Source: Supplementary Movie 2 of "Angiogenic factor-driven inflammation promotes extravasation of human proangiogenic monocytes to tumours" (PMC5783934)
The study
The authors examine how subsets of human blood monocytes leave vessels to enter tumours, using human tumour xenografts in mice and live imaging of monocytes on cultured human endothelial cells (HUVEC) under flow.

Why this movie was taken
It illustrates the tracking method used to quantify the steps of monocyte recruitment. Isolated human monocytes are perfused over a HUVEC monolayer (0.05 Pa) in phase contrast. The same field is shown twice: left without tracks, right with numbered tracks, red for a cell's path before transmigration (crossing the endothelial layer) and yellow for after. Labels mark an endothelial cell (EC) and a junction. In the authors' scoring, captured monocytes look bright, crawling ones grey to darker with bright edges, and transmigrated ones dark and flat. General protocol: one image every 15 s for 25 min, monocytes delivered after 1 min for 5 min, then wash buffer; whether this 85-frame file follows it exactly is not stated. The endothelial stimulus is not given for this movie; no clock or scale bar is visible.

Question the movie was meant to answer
How does each individual monocyte behave and move relative to the endothelial layer over time under flow?

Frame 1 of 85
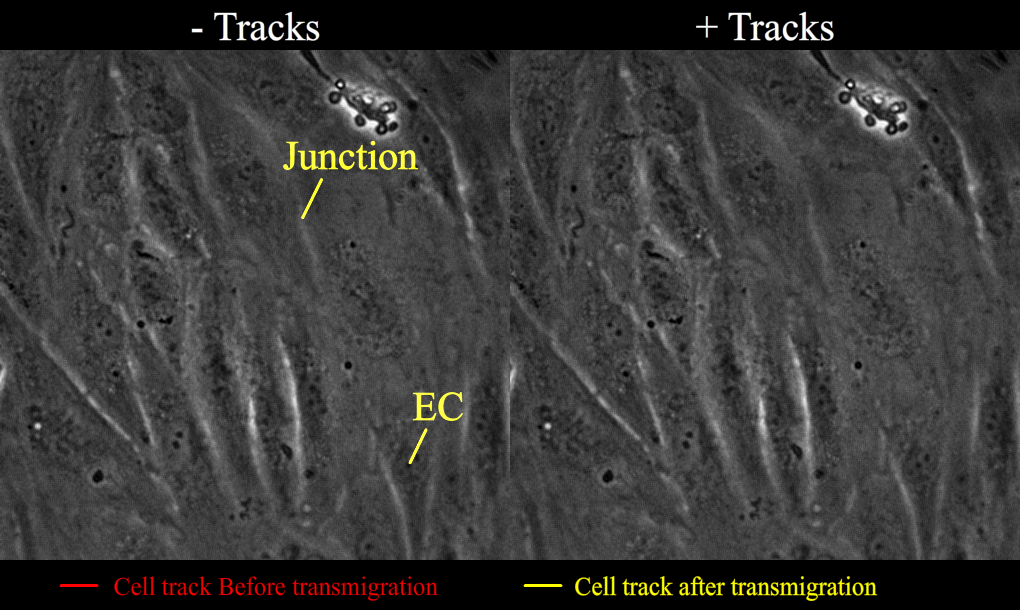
The system is a model of the vessel wall: a confluent sheet of human endothelial cells over which isolated human monocytes will be carried by gentle flow (0.05 Pa). In vessels, activated endothelium displays selectins, chemokines and integrin ligands such as ICAM-1 and VCAM-1. These slow and arrest passing monocytes, which then crawl over the surface, usually until they reach a junction where VE-cadherin and PECAM-1 hold neighbouring cells together, and squeeze through. The stimulus is not stated here, so which of these molecules are present is unknown. Tracking each monocyte will show where it is captured, how far it crawls, and when and where it crosses.

At this moment the endothelium appears to be at its baseline, before recruitment. The cells are spread and mostly elongated, closely apposed along bright, ridge-like borders such as the labelled junction, with granular cytoplasm and nuclei containing dark nucleoli; no obvious gaps break the sheet. No monocyte is recognisable as bright and captured, or as dark and flattened beneath the layer, and no tracks have been drawn, which fits a start before monocytes arrive. The one bright, knobbly body is probably a dying, blebbing endothelial cell or a clump of debris, since it is irregular and ringed by small spheres, unlike a single rounded monocyte.

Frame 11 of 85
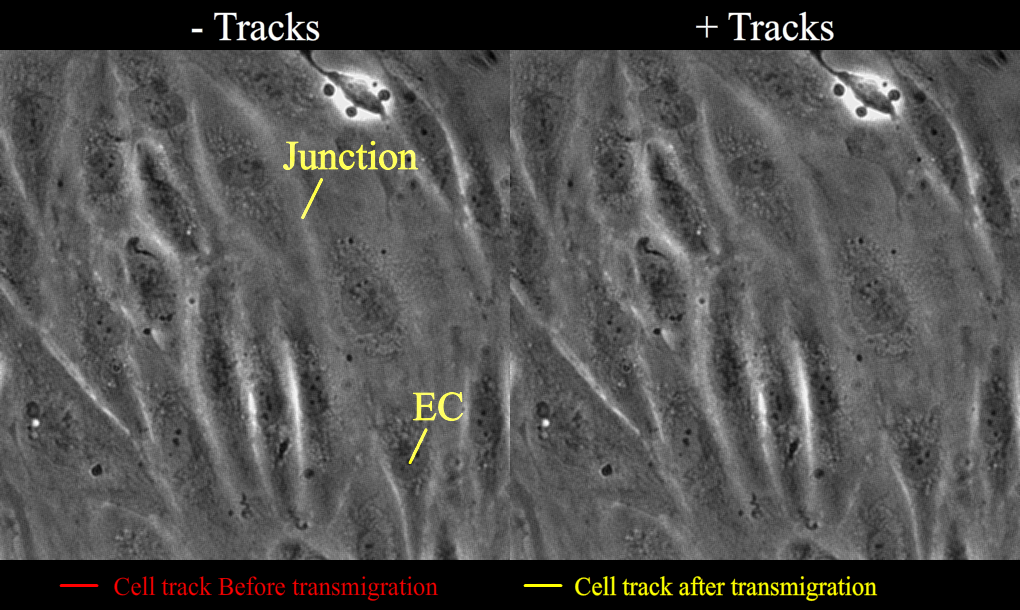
The endothelium is still waiting: no monocyte has been captured and no track has started, so the sheet remains at its pre-recruitment baseline. The cells keep their shapes and their neighbours almost unchanged, and the labelled junction shows no opening, so flow alone is not visibly disrupting the layer. The nuclei, nucleoli and perinuclear granules become clearer all at once at the end, most likely through a change of focus or illumination rather than any response of the cells. Small granules also sit in slightly new places after that step, consistent with ordinary organelle traffic and perhaps a jump in elapsed time.

The one clear local change is in the bright, knobbly body. Its surrounding spheres change from frame to frame: neighbouring ones fuse, and others flatten back onto the body, until only a few remain. After the final step it shows a spindle-shaped core with a tapering process. Such remodelling favours a living but retracted, blebbing endothelial cell over loose debris, with most of the blebs probably taken back into the cell rather than washed away.

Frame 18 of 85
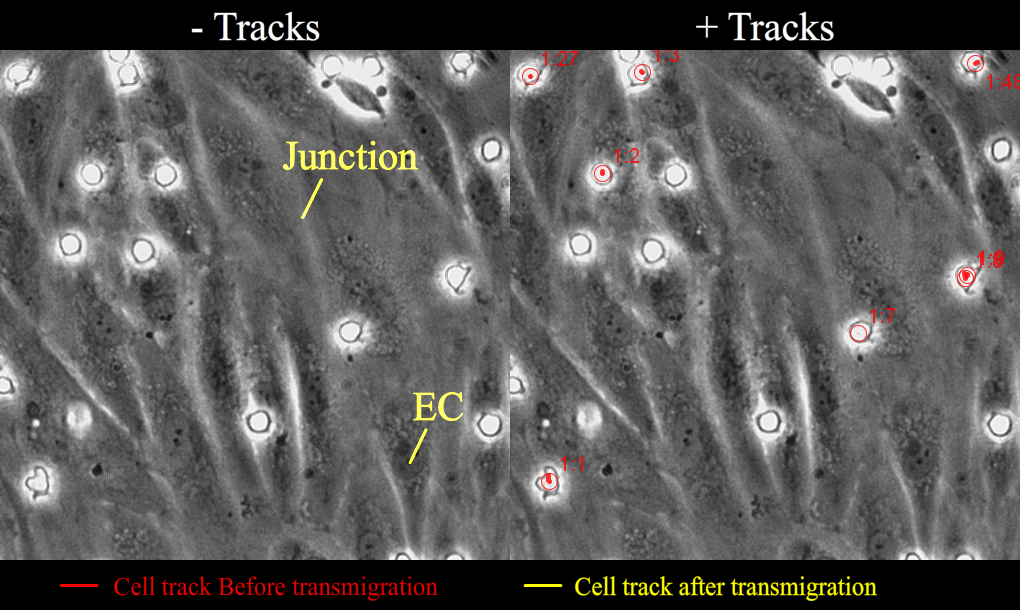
The monocytes have arrived, and the endothelium is now capturing some of them. They first pass as blurred smears above the focal plane, then appear as bright, round cells at the endothelial surface, few at first and about twenty now. Many untracked cells are in a place for only one frame, so they are probably rolling or skimming past rather than arresting. Others hold: cell 1 has stayed almost still since it appeared, followed by cell 2 and the cell near the right-hand border ridge. Holding against flow implies firm adhesion, in other systems through activated monocyte integrins binding ICAM-1 and VCAM-1; these molecules are not seen here.

Cell 1 has become lobed and the right-hand cell angular, probably early protrusion and spreading as actin reorganises. All tracks are still red and very short, and no monocyte is dark and flat, so this is capture, without sustained crawling or crossing. The endothelial sheet remains visibly intact.

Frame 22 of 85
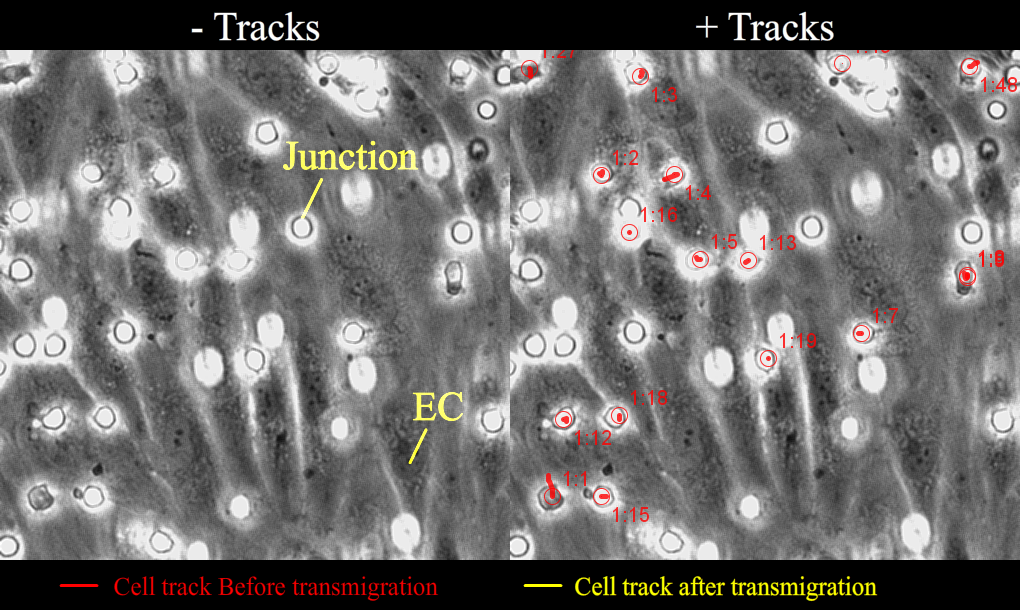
Monocytes are being captured in greater numbers, while the earliest arrivals go beyond arrest and spread on the endothelium. Cells 4, 5, 12, 13, 15, 16, 18 and 19 begin tracks and hold nearly still against flow, whereas many untracked monocytes vanish or change place between frames, so contact often fails to become firm adhesion. Cells 2 and 7 stay round and bright.

Cell 1 goes from lobed and bright to elongated, then grey, shifting a short way before almost stopping. This suggests flattening and early crawling, probably driven by actin protrusion and integrin attachment. Its shift lies along the axis of the blurred streaks of passing cells, but the streaks do not show which way the flow runs, so drag and crawling cannot be told apart here. Cell 27 darkens and elongates too. The cell at the right-hand border ridge (8/9) pushes out a dark, thin end while its body barely moves, perhaps probing the junction or starting to insert beneath the sheet. All tracks remain red, so no completed crossing is scored, and the monolayer shows no obvious gaps.

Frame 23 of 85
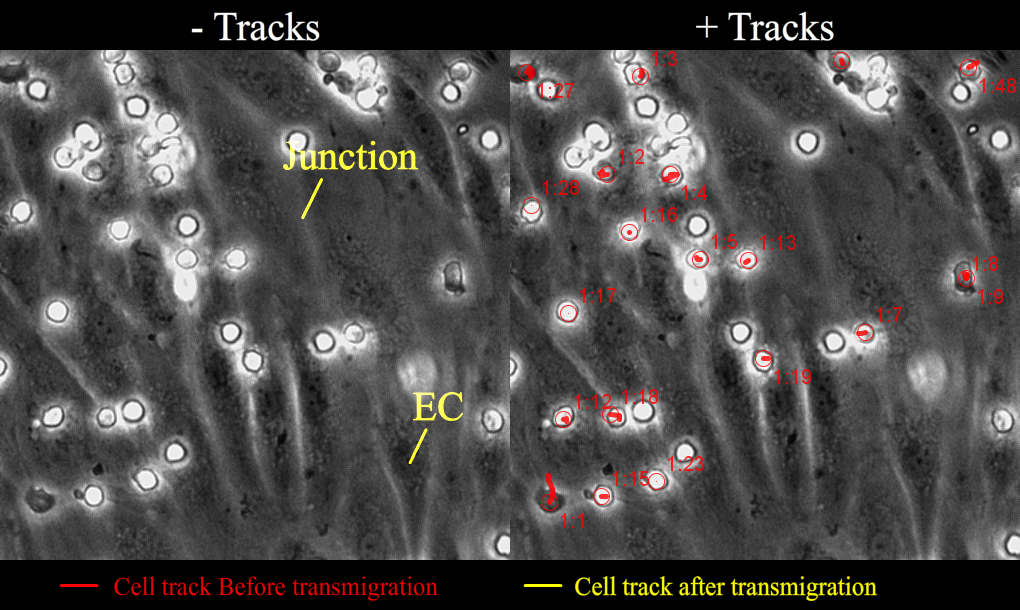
The first monocytes go on flattening after arrest, while the endothelium keeps capturing others. Cell 1 continues to darken, now with little bright halo and an irregular outline, and it hardly moves, so it has flattened tightly against the endothelium or is starting to slip beneath it. Its track is still red, so crossing is not yet scored. Cell 27 is similarly dark. Cell 2 looks greyer but probably has not begun to spread: the whole field dims at this step, and its centre stays more than twice as bright as its surroundings. Cell 8/9 keeps its dark end at the border ridge without clear progress.

Cells 17, 23 and 28 begin tracks, yet many untracked monocytes, including the one at the labelled junction, have gone from their places, so contact remains largely reversible. New arrivals gather beside cells 2 and 4. Adherent leukocytes can capture others through L-selectin and PSGL-1, but a locally stickier endothelium or disturbed flow could also explain these clusters, which may not last.

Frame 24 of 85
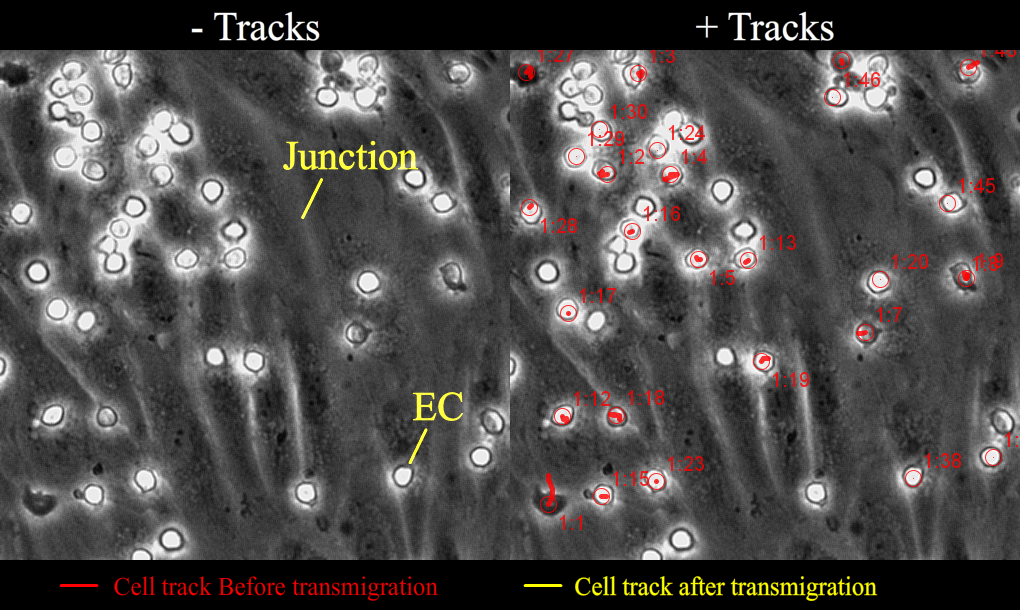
The endothelium is still recruiting while the earliest monocytes flatten further. Cell 1 is now broader and much darker, with a small paler patch remaining, and it has hardly moved; cell 27 has darkened into a ragged-edged, spread shape. Both approach the look of crossed cells, but their tracks are still red. Tight spreading on the surface or partial passage beneath the sheet would look alike here. Cell 7 has gone from bright to grey, so it is probably beginning to spread. Cell 8/9 changes from elongated to angular while keeping its dark end at the border, suggesting an active, actin-driven body anchored at one site.

Among the clusters, the monocytes now tracked as 24, 29 and 30 appear to have stayed close to their earlier positions, so some grouped cells do hold. Others have gone, and new cells collect beside 16, possibly through monocyte–monocyte contact. Cells 20, 38 and 45 are new captures, while the untracked neighbours of 7 and 18 have gone: much contact remains reversible.

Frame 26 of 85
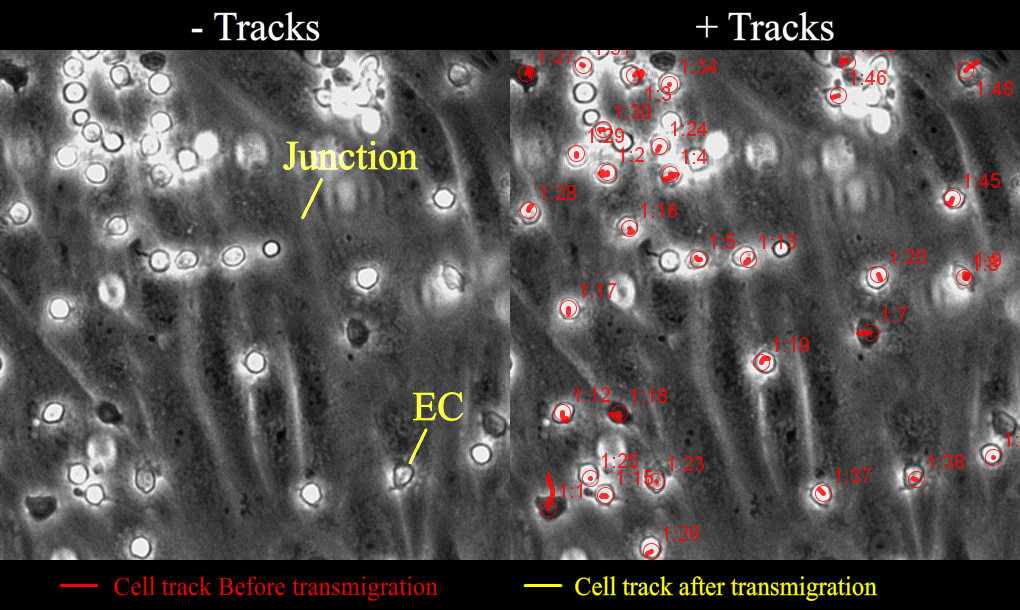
Firmly held monocytes are converting quickly from round arrest to flattened contact, and cells 7 and 18 now follow 1 and 27. Cell 18 goes from pale to dark and angular, and cell 7 from grey to dark within about three frames, both almost in place, so neither needed a long crawl first. Cell 1 has lost its paler patch and is dark throughout. Actin-driven spreading probably thins these cells, lowering their phase halo, and some may be slipping under the endothelium. Their tracks remain red, so crossing is still unscored. Cells 23 and 38 are starting the same change, turning grey and irregular. Cell 2 stays bright and round, so equally long contact does not force a cell to spread.

Cell 16 holds while its clustered neighbours leave, and new cells appear beside 5 and 13. This supports transient grouping around firmly attached monocytes, perhaps through secondary capture. Captures 25, 34 and 37 show that recruitment continues.

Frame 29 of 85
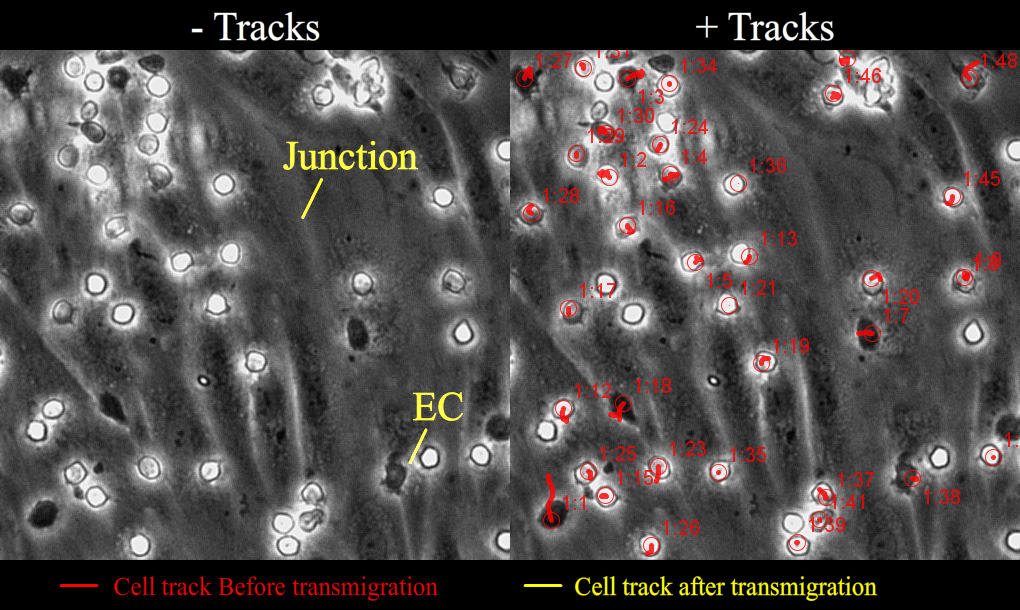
Spreading is now the common next step for monocytes that hold, and it can start abruptly. Cells 17 and 20 stay bright until the last step, then turn grey almost in place. Cells 29 and 30 grey nearby, 30 becoming a darker oval, and cell 3 goes fully dark. Cell 38 changes fastest, from a pale-centred round cell to a dark, ragged one, probably as actin protrusions thin it against the endothelium. Cells 7 and 18 elongate along the long axis of the endothelial cells, 18 at the end of a border ridge. This could be guidance by a junction or partial insertion; all tracks remain red.

Cell 23 now looks rounder and brighter again, so my reading that it was committing to spread was premature.

Capture continues with 21, 35, 36, 39 and 41, the last two close to 37. Most untracked neighbours of 5 and 13 leave at once, while those tracked cells hold: group contact alone does not secure adhesion.

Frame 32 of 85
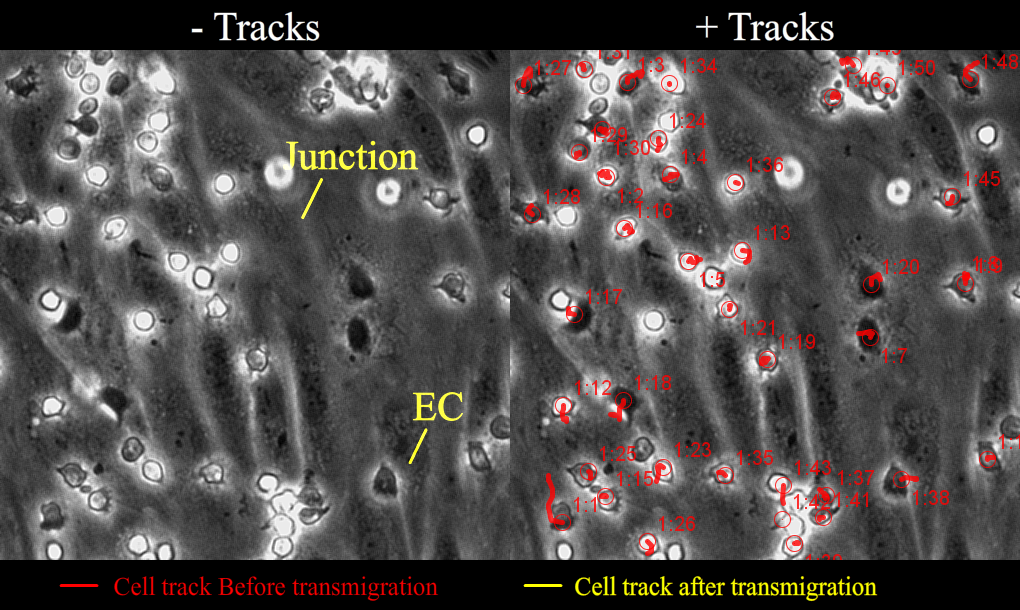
Adherent monocytes keep switching from arrest to a flattened, polarised state, and cell 20 shows how abrupt this can be: it goes from round and pale-centred to dark in one step, then stays beside cell 7. Cell 17 darkens and broadens almost in place. Cell 18 changes from a spindle to a broad dark body with a bright crescent edge, which suits a crawling cell with a raised margin better than full passage under the endothelium. Cell 38 compacts into a teardrop and shifts slightly.

Cell 1 is now greyer and less uniformly dark, so its earlier darkening was not by itself evidence of passage beneath the sheet; it probably reflects reversible spreading. Cells 21, 35 and 45 turn angular with short points, probably actin protrusions testing the surface. All tracks remain red.

Capture continues with 42, 43 and 50. The group around 39 grows, perhaps by secondary capture, while other untracked monocytes still come and go.

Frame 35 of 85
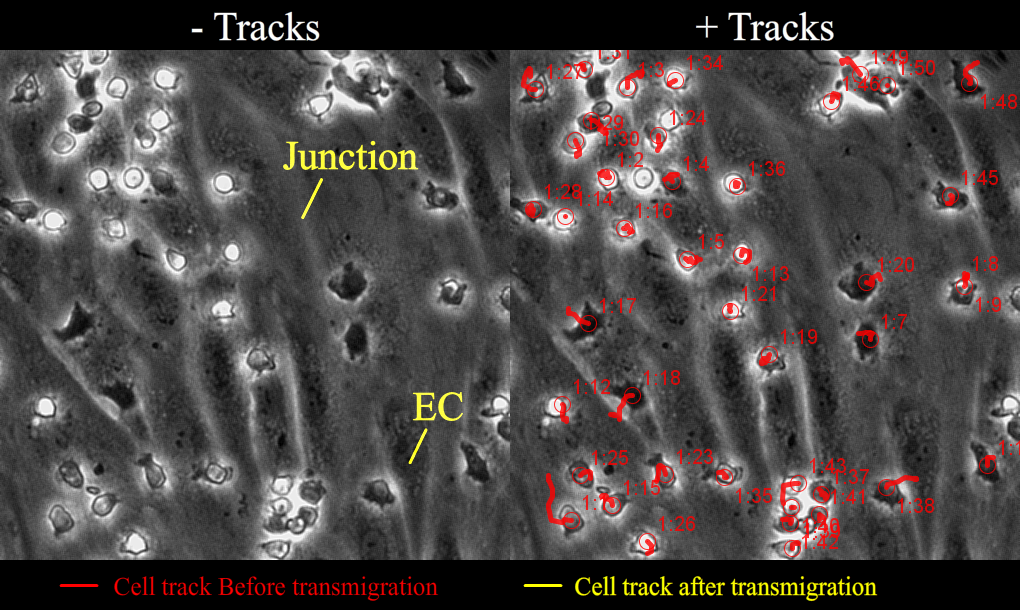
The adherent monocytes are becoming more motile and flatter, while fewer unattached cells pass by or linger, perhaps because delivery is giving way to wash buffer. Cell 17 loses its bright neighbour, shifts a short way, and changes from a smooth dark body to an angular one with points reaching toward a border ridge. Cell 18 stays near its ridge but loses most of its bright crescent edge. Cell 20 widens and pushes out blunt corners. Actin-rich protrusions are probably extending contact with the endothelium, and loss of 18's raised margin fits tighter flattening or the start of insertion. All tracks are still red, so no crossing is scored.

Spreading is still reversible: cell 3 goes from dark to pale and rounded almost in place, while its untracked neighbour does the opposite. Cell 19 extends a dark foot beneath a still-bright body. Cell 14 is a new firm capture, but several untracked cells near 5, 13 and 17 are gone, so arrest remains selective.

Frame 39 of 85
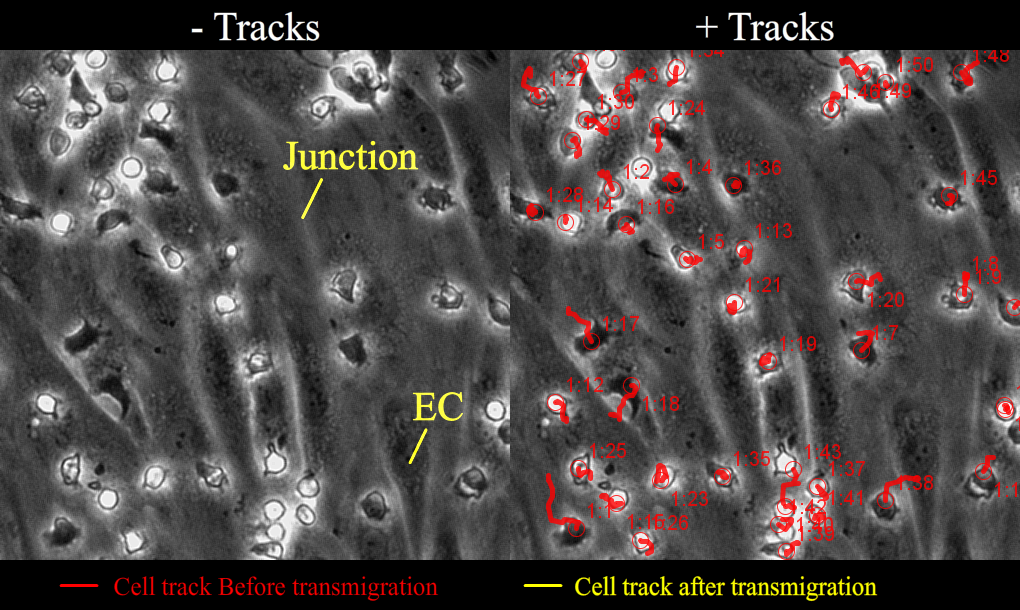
Monocyte spreading is spreading to newer cells, but it remains reversible. Cell 36 holds as a bright, round cell, then turns grey and dark within two steps, almost in place, so it probably flattens by actin protrusion without first searching the surface. Cell 16 becomes a dark, elongated body, and cell 13 shrinks to a small bright remnant beside a dark part, as if only partly spread or inserted. Cell 1 darkens again, while 7 and 17 creep short distances. In the opposite direction, cell 20 loses much of its darkness and regains a bright edge, and 23 and 15 round up, probably as contact loosens.

Cell 18 regains a wide pale crescent against the border ridge, so its earlier loss did not mark stable flattening or insertion. Its dark part may be under the endothelium with the rest still above, but a folded crawling cell or locally lifted endothelium could look alike. All tracks are still red.

The group around 39–43 loosens, with 43 extending points along a ridge.

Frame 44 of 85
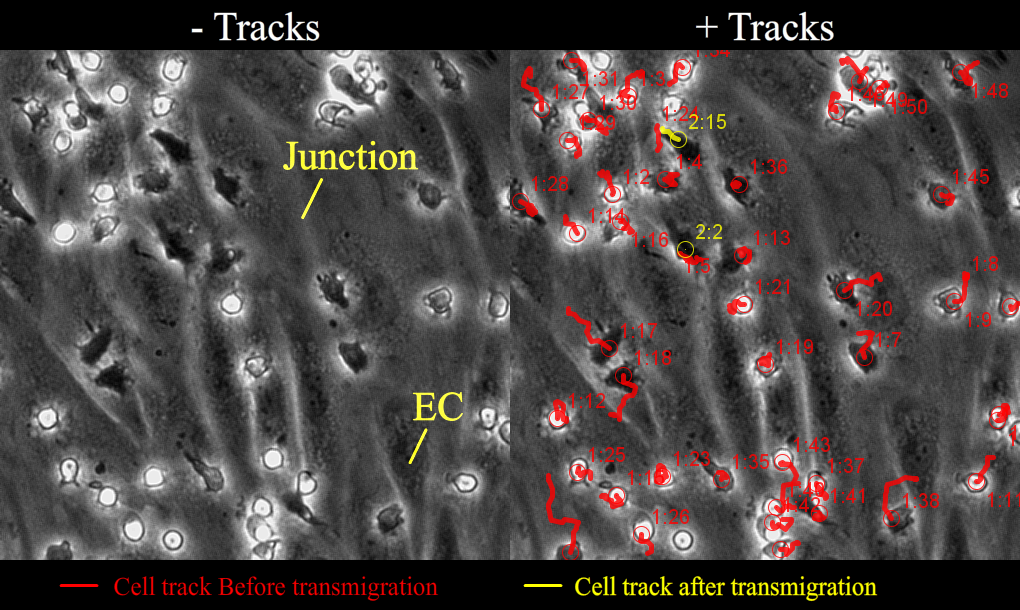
The endothelium is now letting the first scored monocytes through. Track 2:15 changes to post-transmigration where cell 24's red track ends. A dark, flat body already lay beside a bright cell there; it now lengthens and creeps away with no bright halo, fitting migration beneath the sheet.

Cell 5 follows at the last step as 2:2: a thin dark process lies ahead of its still-pale body, then the body darkens into a spiky, flat shape. This suggests that a leading protrusion inserted first and the body followed, probably squeezed through by actomyosin while endothelial contacts opened locally; the route, junctional or through a cell, is unresolved. No lasting gap is visible.

Others remain red. Cell 18 loses its crescent and creeps toward 17, cell 13 darkens, 28 elongates, and 20 darkens abruptly again. Cells 8/9 and 16 turn paler, so spreading is still reversible and darkness alone does not prove crossing.

